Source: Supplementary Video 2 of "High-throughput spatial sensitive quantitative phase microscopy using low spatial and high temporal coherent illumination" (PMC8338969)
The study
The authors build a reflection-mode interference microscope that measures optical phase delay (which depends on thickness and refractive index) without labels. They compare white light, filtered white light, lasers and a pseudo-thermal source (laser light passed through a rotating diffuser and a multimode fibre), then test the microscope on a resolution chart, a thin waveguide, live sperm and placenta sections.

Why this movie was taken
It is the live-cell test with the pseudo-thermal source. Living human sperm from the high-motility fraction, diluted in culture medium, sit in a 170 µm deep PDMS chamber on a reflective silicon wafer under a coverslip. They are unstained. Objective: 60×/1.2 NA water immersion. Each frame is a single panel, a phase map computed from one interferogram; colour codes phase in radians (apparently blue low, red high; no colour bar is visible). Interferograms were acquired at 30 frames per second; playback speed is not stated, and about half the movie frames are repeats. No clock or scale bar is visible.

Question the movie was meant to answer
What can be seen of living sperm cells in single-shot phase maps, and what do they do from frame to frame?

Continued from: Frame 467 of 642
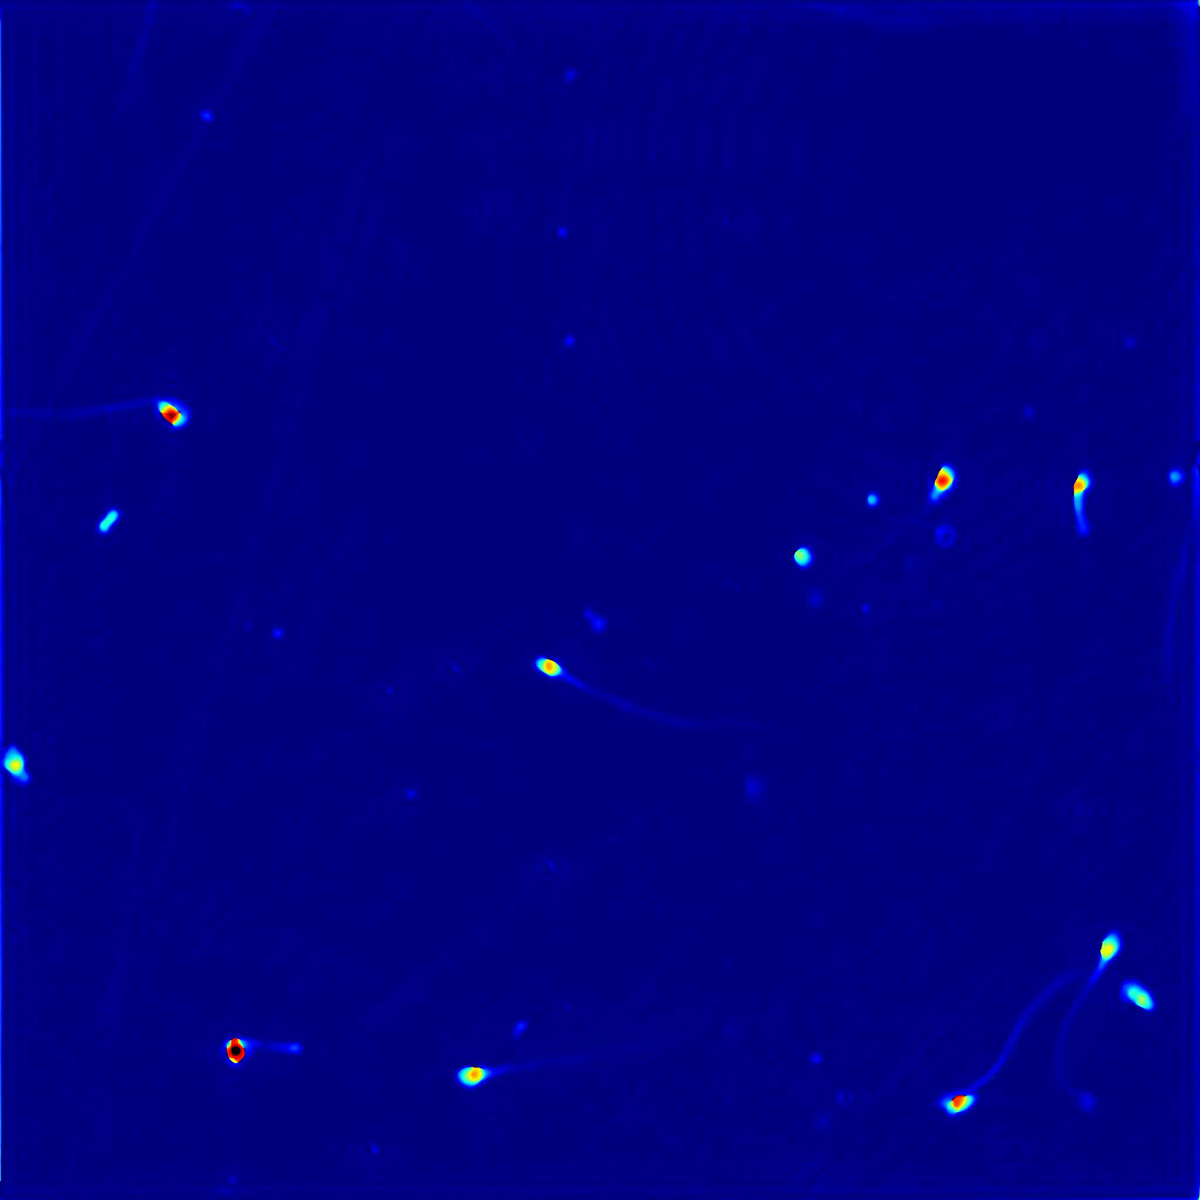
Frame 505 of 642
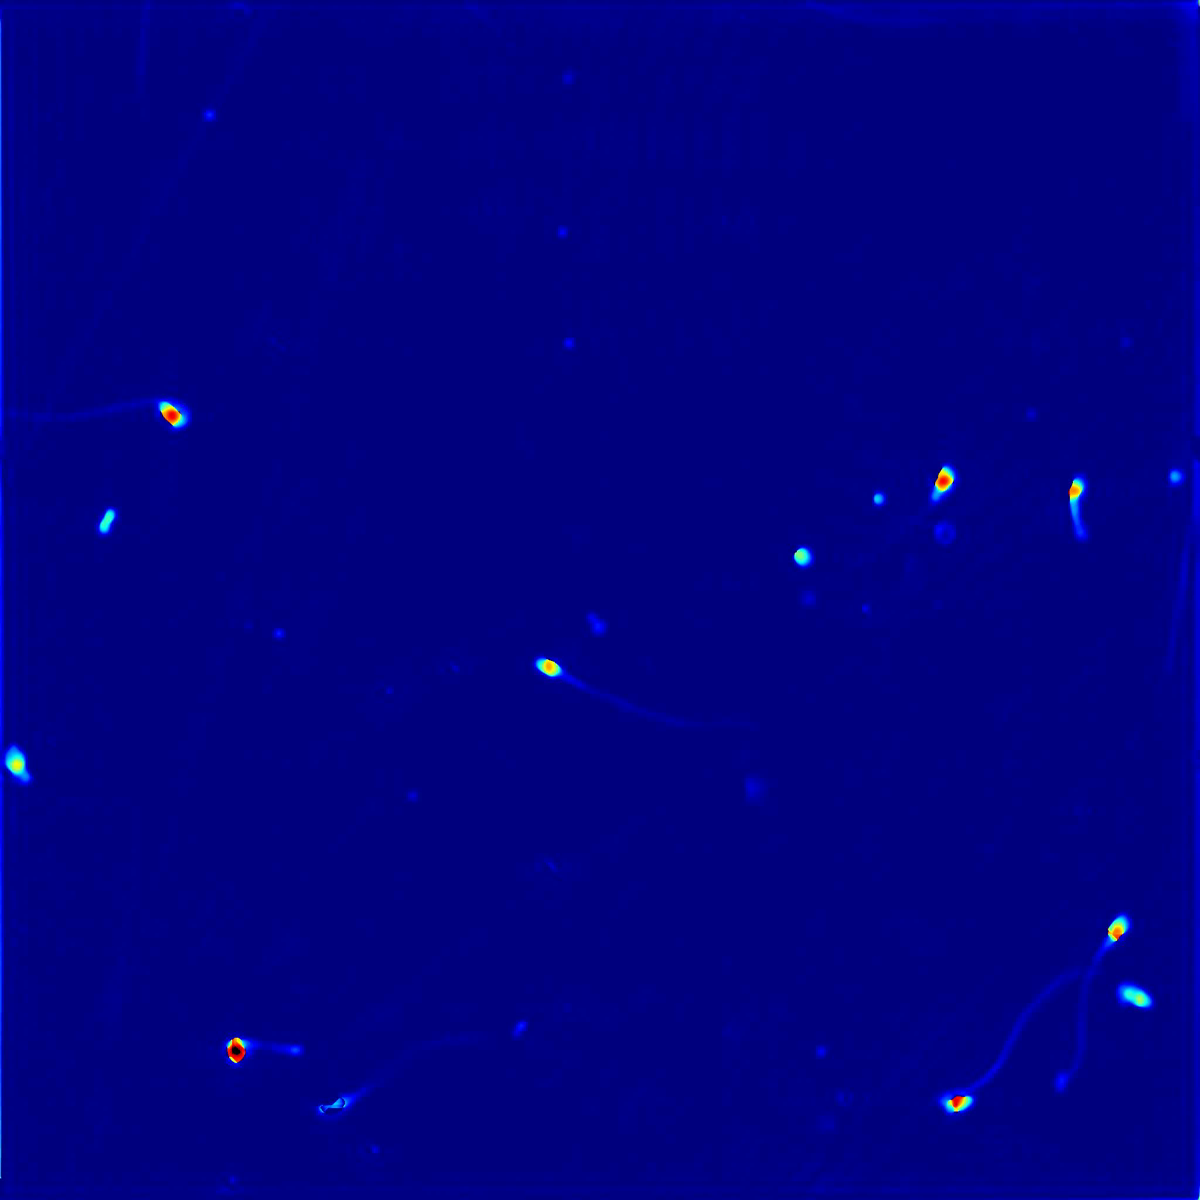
The new swimmer holds its regained thrust, covering about four head lengths again, which supports reading its slow stretches as passing pauses. Its head first advances fairly steadily with little yaw, while the flagellum alternates between nearly straight and a curve confined to its far part, as if dynein-driven bends grow as they travel tailward. The beat then changes: the head swings toward the lower edge with little gain along its course, and the tail forms a shallow S set steeply behind it. The head has broken up and recovered several times along this run and breaks into a thin sliver again here, so it probably rolls throughout rather than only with this recoil. One yaw cannot yet show a turn.

The lower-edge sperm gains less than one head length as its tail loses its deep bow and swings the dense body across. Its head breaks up for several exposures, then recovers, fitting another slow roll. The right-hand sperm still trails its tail at the border. The neighbour and second long-tailed cell show no beat.

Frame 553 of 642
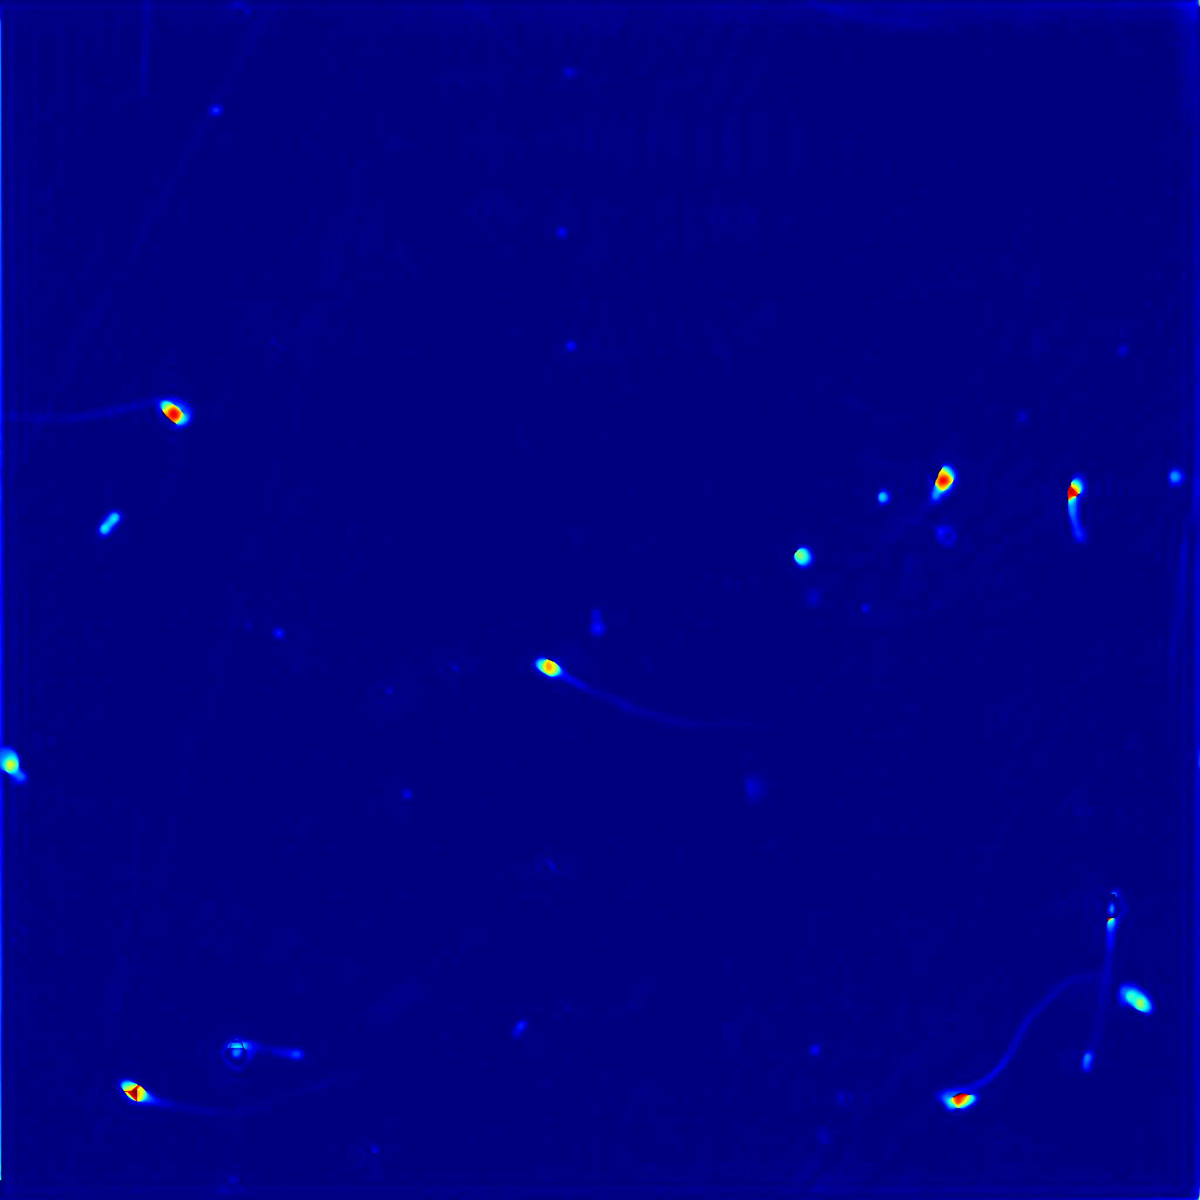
The new swimmer sustains its run, covering about six head lengths in this longer interval, a pace like its best. Its course stays nearly parallel to the lower edge, so the earlier steep swing was beat recoil rather than a turn. Progress is uneven: it slows for about five exposures as its head draws level with the tail tip of a stationary short-tailed sperm, then regains its pace. The flagellum ends in a bow opposite to its earlier arch, consistent with dynein-driven bends alternating sides.

It passes close beside that stationary cell without being caught or displacing it. The slowing could reflect brief contact or drag, but the swimmer has slowed before with no cell so near. A thin phase bridge between their heads lasts only for the pass and is probably an unwrapping artefact. The stationary head's later collapse in phase is probably another, as its outline and tail stay put.

The lower-edge sperm gains less than one head length as its tail straightens, carrying the dense body across; its head narrows, then breaks, fitting another roll. The neighbour and second long-tailed cell show no beat.

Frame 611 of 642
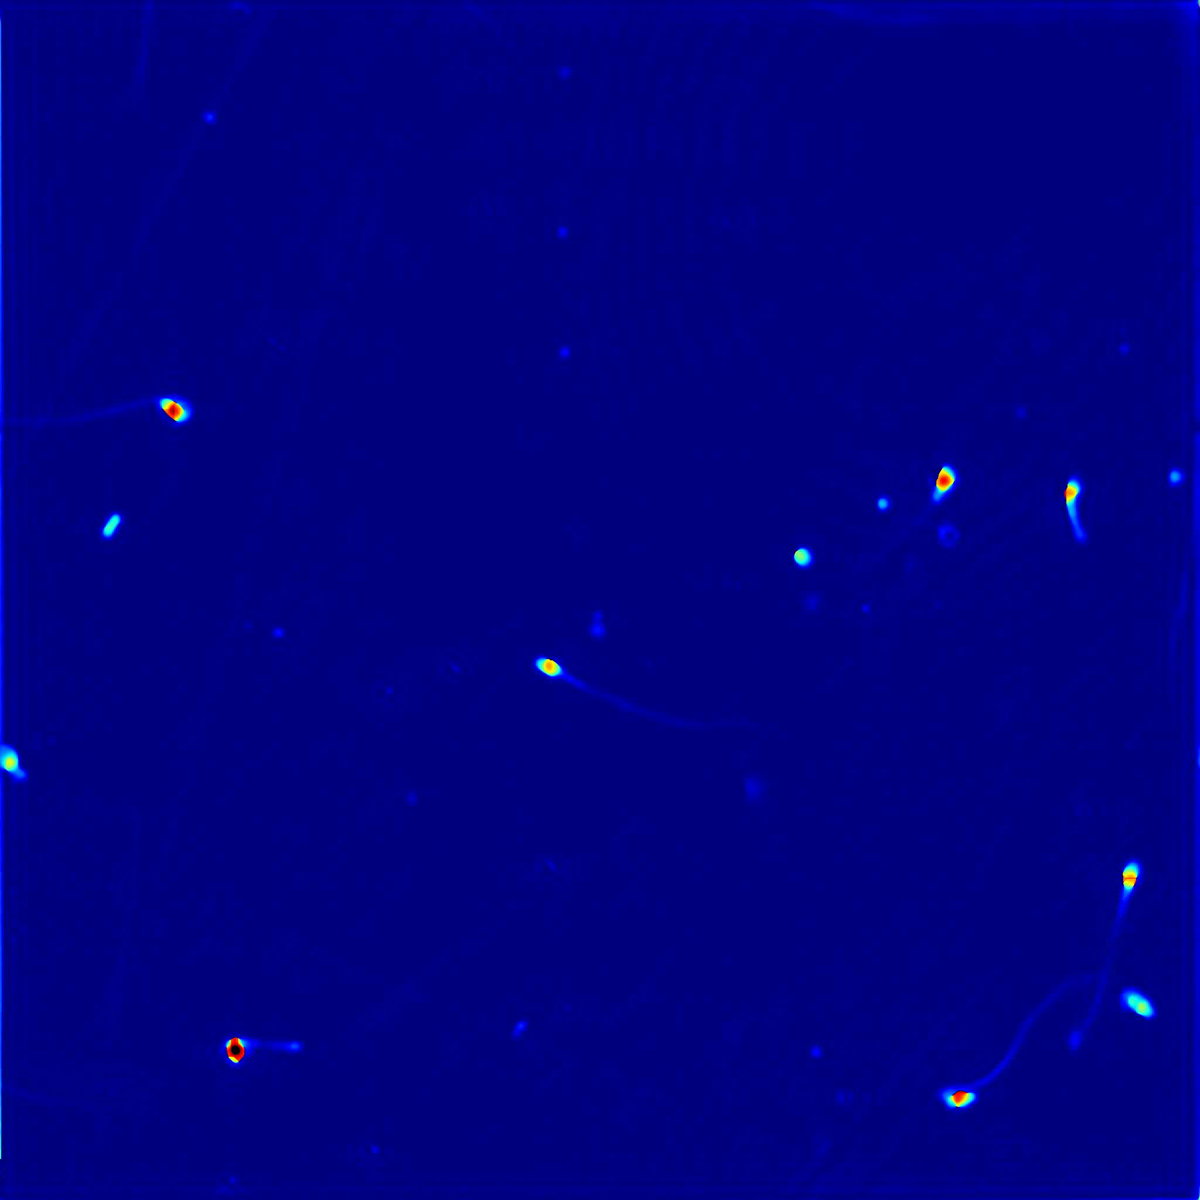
The new swimmer carries its run to the end of the field: its head covers about four head lengths in the first half of the interval, matching its previous pace, then crosses the side border head first. Its alternating flagellar bends keep producing steady thrust, and it leaves without a lasting slowdown. Its head breaks up and recovers several times on the way, consistent with further rolling. The faint trailing flagellum still changes shape at the border, so dynein-driven bending probably continues out of view.

The lower-edge sperm gains only about one head length, tilting its heading as its straight tail takes a gentle curve and draws the dense body along. Its head recovers, breaks again and recovers, favouring slow rolling.

The stationary short-tailed sperm's head switches several times between collapsed and very high delay, even after the swimmer has gone, while its outline and tail stay fixed, strengthening the unwrapping explanation. The neighbour and second long-tailed cell still show no beat.

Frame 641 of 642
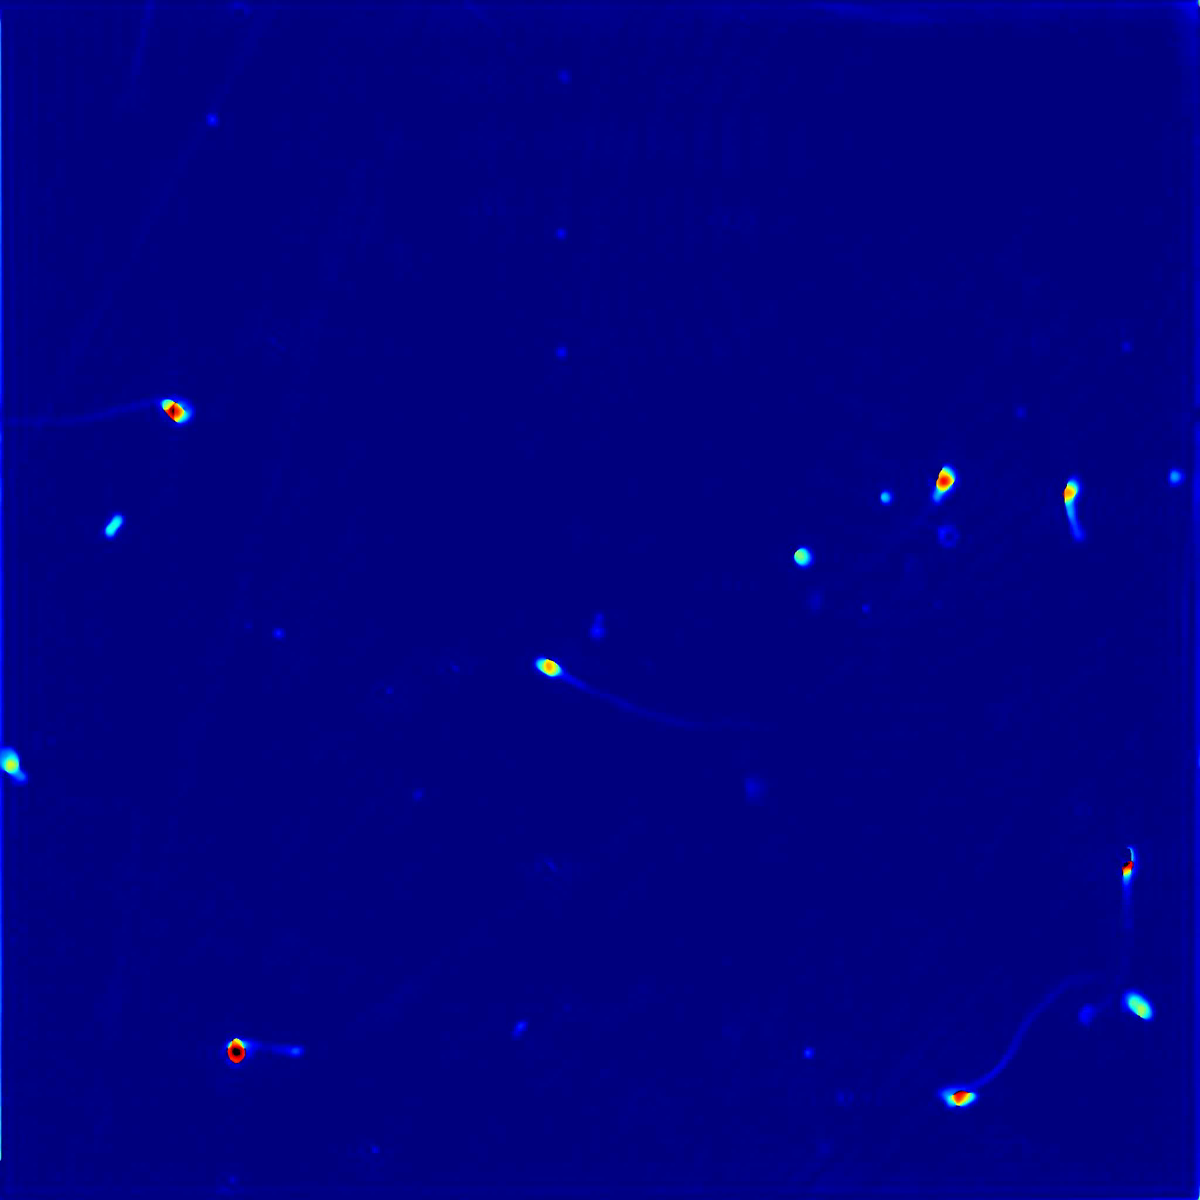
With both fast swimmers gone, the lower-edge sperm is the one cell still clearly beating well inside the field, and it turns little of that work into travel. Its head gains only about a third of a head length, although the flagellum goes from a gentle curve to a deep bow that hooks toward the dense body, then straightens near the head. The head tilts as the tail bows and swings back as it straightens, the expected recoil. The dense body trails headward by slightly less than a head length, so it remains linked to the tail, and drag from it probably contributes to the poor thrust.

The head first recovers as a broad, low-delay oval, then narrows, gains delay and breaks into a sliver, again fitting a slow roll. Through the movie it has narrowed like this about every 22 exposures (0.7 s), each time near one or other side of a gently weaving path. That fits a full roll about every 1.4 s along a helical course.

The stationary short-tailed sperm's head briefly collapses in phase and recovers without moving, as before. The neighbour and second long-tailed cell never show a convincing beat; single exposures cannot tell whether they are dead, inactive or stuck.

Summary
Human sperm turn ATP into travel by dynein-driven bending of the flagellum, which pushes a dense, flattened head through the medium. Four swimmers did this here, each differently. Times are frame numbers; if no exposures were dropped, 642 half-repeated frames cover roughly 11 s.

The middle sperm reversed its tail bend by frame 13 and travelled from frame 41 with wide yaw, often flipping its tail and then holding it (frames 147–157, 213–223). Its head left around frame 263 and its tail lingered past 331. The right-hand sperm drew its tail away from its neighbour's, nearly stalled at the border around frame 331, and its head had left by 433. A second fast swimmer entered around frame 263, zigzagged across the field at about four head lengths per 15 exposures, paused for about 0.2 s near frames 407–417, and left by 611. The lower-edge sperm beat throughout but advanced slowly, with a dense body at its tail end from about frame 300.

Swimmers' heads alternated between broad, low-delay and narrow, high-delay profiles, which probably reports rolling. The neighbour and second long-tailed cell showed no convincing beat.

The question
The movie answers it partly. Single exposures clearly capture heads together with much of the thin flagellum, even in swimming cells (frames 1, 153, 331, 433). Between frames, sperm advance head first, reverse their bends, yaw and probably roll, while others keep nearly the same shape and place (compare frames 1 and 641).

Quantification is weaker. Steep head phase often breaks unwrapping (frames 1, 433, 641): the raw interferograms of the same cells (Supplementary Video 1) still outline whole heads there, and swimmers' heads are narrower in broken exposures than in intact ones. Peak delays in broken heads are unreliable, and no structure inside the head can be identified with confidence. Tail tips fade or leave focus. Tethered human sperm beat at about 20 Hz [PMC5680276], too fast for 30 exposures per second to measure without ambiguity. Without a scale, clock or colour bar, speed and phase stay relative.

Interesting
1. The lower-edge sperm's dense body follows its tail end (frames 331, 433, 641), and its visible tail is shorter than the right-hand sperm's. It could be a coiled tip or attached debris that costs thrust. The link is fairly sure; its identity and its effect on thrust are not. Refocusing, membrane and tubulin stains, and comparison with free-tailed cells would test this.

2. The lower-edge sperm's roll is slow enough to follow: its head narrows about every 0.7 s, at alternate sides of a weaving path, so one full roll probably takes about 1.4 s. A rolling nucleus should keep its area-integrated phase nearly constant, and in this cell's intact heads the summed signal varies by about 5% while the peak varies by about 14%. Peak delay also rises as the head narrows in both fast swimmers, but not clearly in the right-hand cell. I am fairly sure of rolling here; faster cells' roll rates may be aliased. Imaging at several hundred frames per second, with better unwrapping or two wavelengths, would test this.

3. Both fast swimmers sometimes hold one tail shape for several exposures and lose roughly half their forward speed, while other cells keep beating. The new swimmer's stop near frames 407–417 is probably a real pause. For the middle sperm, which creeps forward while its shape looks held, a beat near the exposure rate could mimic one. Faster imaging, with and without calcium buffering, would separate these.

4. A short-tailed sperm near the right border stays in place while its tail direction wanders by up to about 15° from its starting range (frames 1, 331, 641). Its mean squared turn grows roughly in proportion to time with no beat, as expected of Brownian pivoting about a loose attachment, so weak beating is unlikely. Its short tail could be tilted, coiled or broken; focal stacks and a viability dye would tell.

